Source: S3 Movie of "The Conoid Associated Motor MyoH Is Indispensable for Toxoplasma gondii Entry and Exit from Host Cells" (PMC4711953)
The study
The authors characterise myosin H (MyoH), a class XIV myosin motor of the parasite Toxoplasma gondii. They make an inducible knockdown line (myoH-iKD) in which anhydrotetracycline (ATc) switches off MyoH expression, and test what the motor does in the parasite's cycle of growth inside, exit from and entry into host cells.

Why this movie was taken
It is the +ATc half of a pair; S2 Movie shows the same line without ATc. Tachyzoites grow inside vacuoles in host cells (human foreskin fibroblasts in the paper's egress assay) and had 48 h of ATc. Egress is induced; the paper's fixed-cell assay uses the calcium ionophore A23187, but the inducer and moment of addition are not stated for the movie. Single greyscale panel, apparently transmitted light, no fluorescent marker. The printed label reads "MyoH-iKO + ATc", whereas the caption says myoH-iKD. Recorded at 2 frames per second, played at 50; clock in minutes:seconds, 00:00 to 18:04. Scale bar 10 µm.

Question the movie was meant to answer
After induction, what do parasites lacking MyoH, their vacuoles and the host cell do, and when?

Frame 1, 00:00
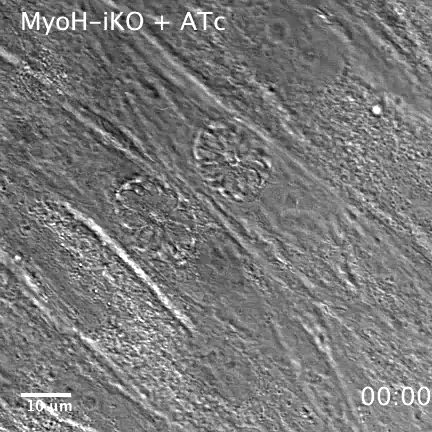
Two parasitophorous vacuoles sit among long, flat fibroblasts, each holding a clone of Toxoplasma tachyzoites still arranged for growth. In both, the parasites radiate as narrow wedges from a common centre, most clearly in the upper vacuole, about 15 µm across. This is the rosette left by repeated synchronous division, in which sisters usually stay joined at their basal ends through a residual body, with their apical ends facing outward. Such ordered rosettes suggest that these parasites could divide and organise themselves during 48 h of ATc, although the frame cannot show how much MyoH remains.

In normal egress, as known from other work, rising parasite calcium triggers microneme secretion and conoid extrusion. Secreted perforin helps breach the vacuole membrane, while adhesins coupled to actin are driven rearward by myosins so that the parasite glides out. MyoH lies at the conoid, at the apical tip, and MyoA acts along the body behind it. Removing MyoH therefore asks whether signalling and membrane damage can proceed without movement out of the cell.

At this moment the vacuoles have compact, rounded outlines, no parasite lies free, and the fibroblasts remain spread and streaked lengthwise. Nothing yet indicates a response, and whether inducer is already present is unknown.

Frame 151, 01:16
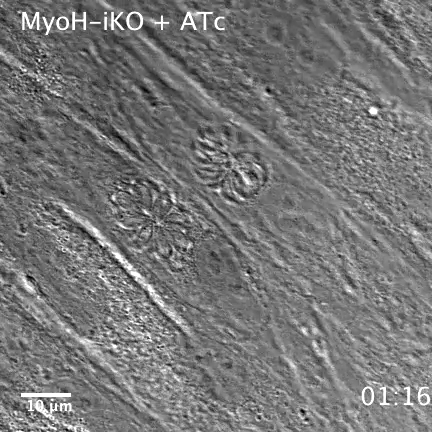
Both parasite clones have begun to change their packing, the upper one first, yet no tachyzoite has left. By about 00:24 to 00:38 the upper rosette loses its smooth round outline. It becomes notched and two-lobed, with the parasites on one side splayed like separate fingers and those on the other curved together, all still converging on the common centre. The lower clone follows by about 00:50, its parasites standing out as distinct petals with a more irregular edge.

The staggered timing, with nearby fibroblast borders still sharp, argues against focus drift alone. Probably the parasites are responding to the inducer by bending or shifting, and the vacuole may be slackening around them; contrast alone cannot show microneme secretion or membrane rupture. Such limited rearrangement would not require MyoH-driven gliding.

The fibroblasts remain spread. A smooth, probable host nucleus beside the lower vacuole becomes more distinct, which could be an early host response or a slight focal change.

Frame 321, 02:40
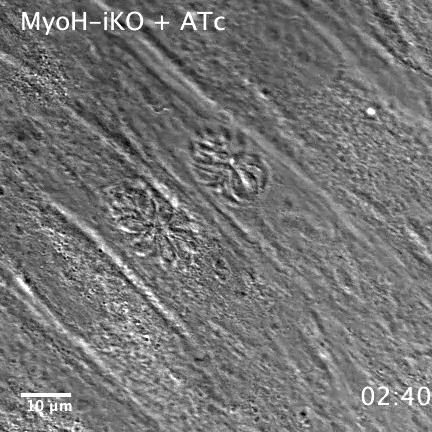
Parasites in both vacuoles remain in place, while the host cell around the lower clone now shows the clearest change. Until about 02:12 both rosettes hold nearly the same arrangement, so the early rearrangement did not lead into gliding. The upper clone keeps its splayed and curved groups, and the lower parasites still converge on their centre, although their outlines become less distinct. Staying joined by a residual body could help keep them together, but cannot alone explain the lack of exit, since normal egress breaks that order.

From about 02:26 a thick ridge appears in the host beside the lower vacuole. The smooth nuclear region loses its clear border, leaving a small oval, perhaps a nucleolus, amid coarser cytoplasm. Probably this fibroblast is contracting or thickening; if the inducer is A23187, host calcium could rise too. Host damage from vacuole leakage is another possibility, and some focal shift may contribute. None of this establishes that the vacuole membrane has ruptured.

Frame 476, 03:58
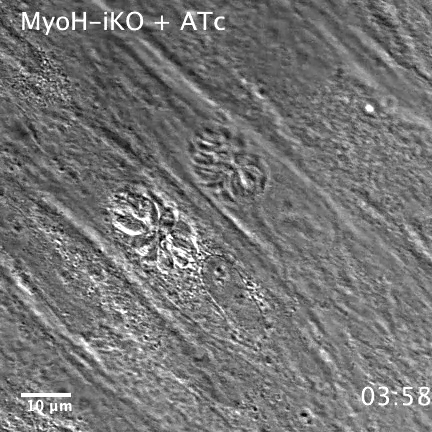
The host cell holding the lower clone is probably losing its normal cytoplasmic state, while the parasites inside it stay put. From about 03:06, and clearly by 03:20, its nucleus regains a crisp border around the small oval, which supports calling that a nucleolus; the earlier loss of the border was probably temporary. Coarse granules, probably organelles, gather or become visible along the nuclear edge.

By 03:32 to 03:58 the lower tachyzoites stand out strongly as plump, separate bodies, with wider gaps between groups that still converge on their centre. Leakage of host cytosol, lowering the refractive index around parasites and nucleus, could explain both changes and would fit perforin-type permeabilisation or ionophore damage. Focus drift cannot be the main cause, because the upper clone and nearby fibroblasts soften over the same minutes while only this cell sharpens. In the companion movie without ATc, a host nucleus gains the same crisp border, amid granular cytoplasm, as its parasites break out at about 03:30 to 04:00. Membrane rupture remains unproven.

No parasite has left either vacuole. In other work, parasites immobilised with cytochalasin D still permeabilise the vacuole membrane when perforin PLP1 is intact (PMC6294395), so a breached but still occupied vacuole is what loss of gliding alone would give.

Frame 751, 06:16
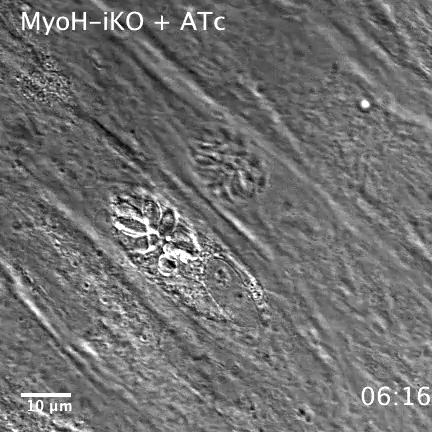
The lower clone is loosening within its host without dispersing. Between about 04:20 and 05:28, one tachyzoite on the side nearest the host nucleus changes from an elongated petal to a thick-rimmed, nearly round profile, having either turned end-on or swollen. Its neighbours stay in place as separate lemon-shaped bodies around a small round structure, probably the residual body. Slow repositioning of this kind could come from a slackening vacuole or from bending of the parasites, and does not require gliding.

The host cell continues to deteriorate. Its edges draw into a clearer spindle around vacuole and nucleus, and small vesicles collect along the nuclear flank. Faint rounded outlines beside the vacuole, about 4 to 5 µm across by 05:50, are probably membrane blebs. Together these strengthen the case for host injury, but do not separate perforin leakage from ionophore toxicity.

The upper clone shows no clear change of its own: its curved group fades and straighter streaks dominate, but the fibroblasts around it blur at the same pace, so it is probably leaving focus. Its host shows no matching granularity or nuclear outline. No tachyzoite has left either vacuole, so host damage around the lower clone is so far uncoupled from exit.

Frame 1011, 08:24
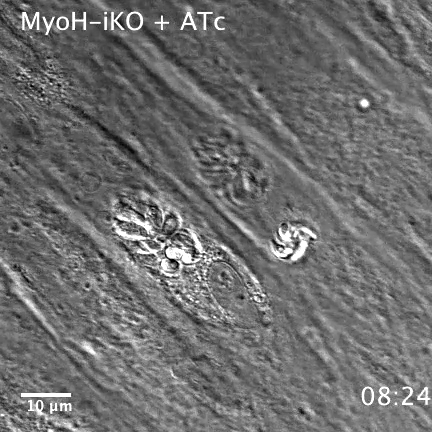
A third Toxoplasma clone drifts over the host monolayer as a free cluster, while both resident clones stay in their vacuoles. It enters at 06:24 as a blur, so above the focal plane, and is sharp by about 06:54, so it probably sank through the medium from an unseen host cell. Its tachyzoites remain bunched like a rosette, presumably still joined at their bases. The cause of its release is unknown; host rupture, before or after induction, could free such a cluster without active exit.

The cluster moves fastest while still out of focus, at about 1.1 µm/s for the first 10 s, and slows to roughly 0.2 µm/s once it reaches the monolayer, covering about 36 µm in two minutes. Gliding needs a surface to pull on, so speed that falls on approaching the cells points to passive flow. The later speed alone would not exclude weak gliding, since MyoA-knockout parasites average about 0.3 µm/s (PMC5242020). Its parasites curve into a pinwheel and none separates.

In the lower clone, a tachyzoite beside the host nucleus snaps into a thick, bright bar within a few seconds at about 06:28 and holds that form. The jump is too quick for gradual slackening, suggesting active flexing or release of stored strain. The small central body becomes indistinct by the end, and probable blebs persist beyond the vacuole.

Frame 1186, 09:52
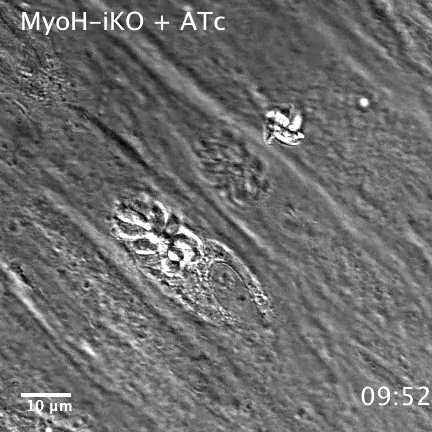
The free clone keeps travelling and turning as a unit, while both intravacuolar clones remain where they grew. It covers about 23 µm in 88 s, passing the upper vacuole and then veering slightly. Its average speed is about 0.26 µm/s, close to its earlier rate over the monolayer but uneven from moment to moment.

The tachyzoites start as a compact pinwheel, extend like splayed fingers by about 09:08, and look gathered again by 09:52. Some of this is tumbling, which presents the cluster from different sides, but the parasites probably also bend around a shared basal attachment. None separates. Flow remains a sufficient explanation for the travel, though residual motor activity cannot be excluded. The cluster shows that being outside a vacuole does not by itself disperse a clone.

In the lower clone, the bright bar beside the host nucleus jerks at about 08:26 and then shortens into round profiles by 09:50, so an elongated parasite has probably tipped toward end-on. Near the centre, another becomes a clear lemon by about 08:58 and then thickens. Some tachyzoites can therefore still change posture, by their own force or by being pushed. The upper clone is too blurred, along with the fibroblasts around it, for any change to be read. The injured host's nucleus and granular flank persist, without collapse or visible release.

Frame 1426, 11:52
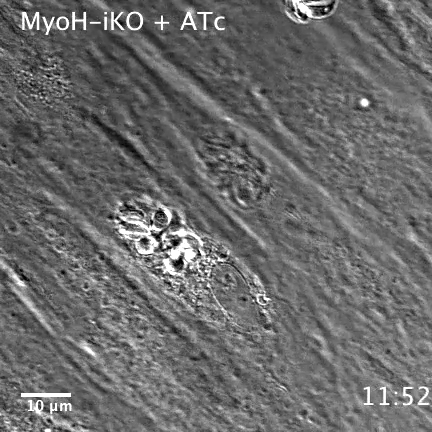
The lower clone is still changing shape inside its vacuole without gaining a way out. Two of its outer tachyzoites turn from petals into round, thick-rimmed profiles, mostly after about 11:00, joining the one that rounded earlier. They have either tipped end-on or swollen. Bending about the shared base would explain the first, ionophore or osmotic stress the second, and the view cannot decide. At about 11:22 the parasites at the centre rearrange abruptly, within a few seconds, while their outer neighbours hold still. Such a jerk suggests brief active flexing or release of strain, not steady swelling.

The free cluster reaches the edge of the field after another 23 µm or so, unevenly: about 0.15 µm/s at first, near 0.4 around 10:32 to 10:52, then slower again, with part of it still in view at 11:52. One parasite swings out as a crescent by 10:12 to 10:32, and several then splay apart while still converging at one end. This fits tumbling with some active bending, but steady body-length gliding is absent and no parasite detaches.

The injured host keeps its nucleus, though the border is fainter on one side, and a small vesicle enlarges at its flank, probably a bleb. The upper clone remains clustered; a rounded profile emerges at one end as focus partly recovers, so it may not be new. Neither vacuole has released a parasite.

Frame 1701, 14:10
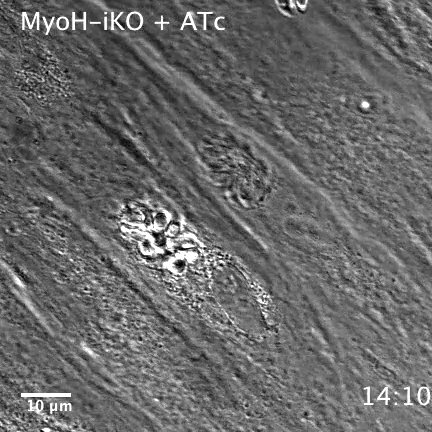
The lower clone keeps loosening around its shared centre without breaking up. Another tachyzoite, beside one of those already rounded on the side facing the upper vacuole, closes into a small thick-rimmed ring. Its first change, near 12:42, comes with an abrupt shift of focus, but the ring goes on closing until about 13:40 while the view is stable, so a real change of posture is likely. By 14:10 a dark body, probably the residual body, stands out amid the parasites. Several have thus tipped end-on or swollen one by one, instead of lining up and gliding out.

The injured host's nuclear border softens at that same focus shift, and the vesicle on its flank is replaced by granules, so neither shows new rupture. The granules also show that the damaged cytoplasm is coarse at more than one depth. At the far end of the nucleus a small rounded bulge, probably a bleb, comes into view.

The upper clone regains detail and shows a rounded outline at one end from about 12:46. Because the refocus reveals it, this is not evidence of a response at that moment. The free cluster lingers at the edge of the field, shifting only a few micrometres in over two minutes. Such slowing fits weaker flow or attachment to the monolayer, not sustained gliding. No resident parasite has escaped.

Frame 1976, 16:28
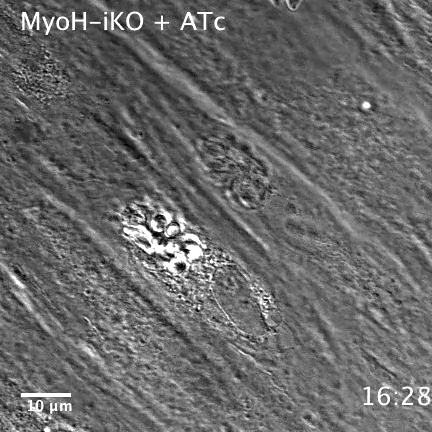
The lower clone is still rearranging around its base instead of dispersing. On the flank away from the upper vacuole, a tachyzoite seen as a round profile flips within about 6 s, at 14:38 to 14:44, into a short thick bar, which then slides toward the shared base. The neighbour beside it opens into a clear lemon shape. The paired rings facing the upper vacuole persist. This reversal favours tilting over irreversible swelling for at least that parasite, and its speed suggests active flexing or sudden release, since surrounding cells do not move. The dark body at the base stays in place but is reduced as bright parasite profiles crowd around it, so it is still a candidate residual body, though a gap between parasites is possible.

In the upper clone, the rounded outline at one end, about 6 to 7 µm across, fades and clears again without a lasting change. It is too wide for one end-on tachyzoite, so it is probably a curled parasite or group, or a bulge of the vacuole.

The injured host's nuclear border sharpens again, and the probable bleb at its far end enlarges to about 3 µm. Fine threads appear there and in the neighbouring fibroblast, perhaps mitochondria or membrane folds, although refocusing could reveal them. The free cluster has almost slipped from view. Neither resident vacuole has released a parasite.

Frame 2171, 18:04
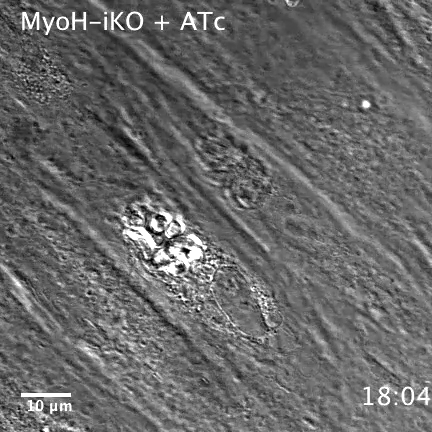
Both resident clones reach the end of the recording, about 18 minutes, still inside their host cells. The lower tachyzoites keep shifting around their shared base: the one-sided lemon profile becomes a solid, curved band by about 17:12, one of the paired rings narrows toward a wedge, and the parasites nearest the host nucleus regroup at the end. A brief jerk at about 17:26 blurs several for only a few seconds. The ring's narrowing again favours tilting over permanent swelling. A small round body shows at the centre from about 17:00, where the dark body lay, which supports its being the residual body.

The injured host's nucleus keeps its border, and the probable bleb at its far end becomes better outlined. The upper clone's circle softens but stays in place.

The parasites therefore twitch within the clone and their host deteriorates, yet no gliding exit follows. In the companion movie without ATc, tachyzoites start breaking out at about 03:30 and lie scattered well beyond their vacuoles by 10:00. The contrast fits loss of the MyoH-dependent start of motility: in other work MyoH begins moving actin-linked adhesins at the conoid and MyoA takes over (PMC6372287). The movie still cannot show MyoH levels, confirm that the vacuole membranes opened, or exclude later egress.

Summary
Toxoplasma normally leaves its host in linked steps: calcium rises, micronemes secrete, membranes are breached, and actin-myosin gliding carries the parasites out. In other work, MyoH starts that movement at the apical conoid and MyoA continues it (PMC6372287). Here two ATc-treated clones start as ordered rosettes in fibroblasts (00:00), so growth and division had probably proceeded. Both loosen by 00:24 to 00:50. From about 02:26 the lower clone's host thickens; by 03:58 its nucleus and parasites stand out sharply while the rest of the field softens, so a real change such as cytosol leakage is likely. Probable blebs follow. Lower tachyzoites then tilt, round up, sometimes reverse, and jerk abruptly (about 06:28, 08:26, 11:22, 14:40 and 17:26), still grouped around their shared base. After its early loosening, most change in the upper clone follows the focus. A third clone enters at 06:24 above the cells at about 1 µm/s, settles, tumbles past as a cluster at roughly 0.2 to 0.4 µm/s, slows near the edge of the field and is never seen to disperse. At 18:04 both resident clones remain where they grew.

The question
Mostly. Neither resident clone exits in 18 minutes: compare 00:00, 08:24, 14:10 and 18:04. In the companion movie without ATc, parasites brighten and bend from about 03:05, break out from about 03:30 and are widely scattered by 10:00, while a host nucleus gains the same crisp outline seen here. Host change thus comes with exit in one movie and without it in the other, which fits signalling and damage proceeding while gliding fails. Neither movie shows that the vacuole membranes opened, when inducer was added, or how much MyoH remained. One field per condition, the upper clone's lack of a clear host response and the free cluster's unknown origin also limit the answer.

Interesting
1. The free clone stays bunched outside a cell. Separation may itself need motor force to break the residual-body links. Cohesion is clear; the cause is uncertain. Its fastest travel came before it settled, so flow probably carried it. Image a membrane or residual-body marker while applying gentle flow to free clusters with and without MyoH.

2. Lower tachyzoites are not paralysed: they switch between round and elongated profiles and jerk within seconds while neighbours hold still. This suggests bending, perhaps from MyoA, calcium-driven cytoskeletal changes, or release of strain at the shared base. I am fairly confident of tilting, moderately of active force. Test with three-dimensional imaging, cytochalasin D, and MyoA loss combined with MyoH depletion.

3. The lower clone's host deteriorates while the upper clone's surroundings stay comparatively smooth. The vacuoles may differ in perforin release or membrane breach, or the hosts in ionophore sensitivity. That the hosts differ is fairly clear, since focus drift acts the other way; the cause is not. Test with a vacuole-targeted fluorescent protein, a host permeability dye and parasite calcium reporter, including perforin-deficient parasites and uninfected cells given inducer.

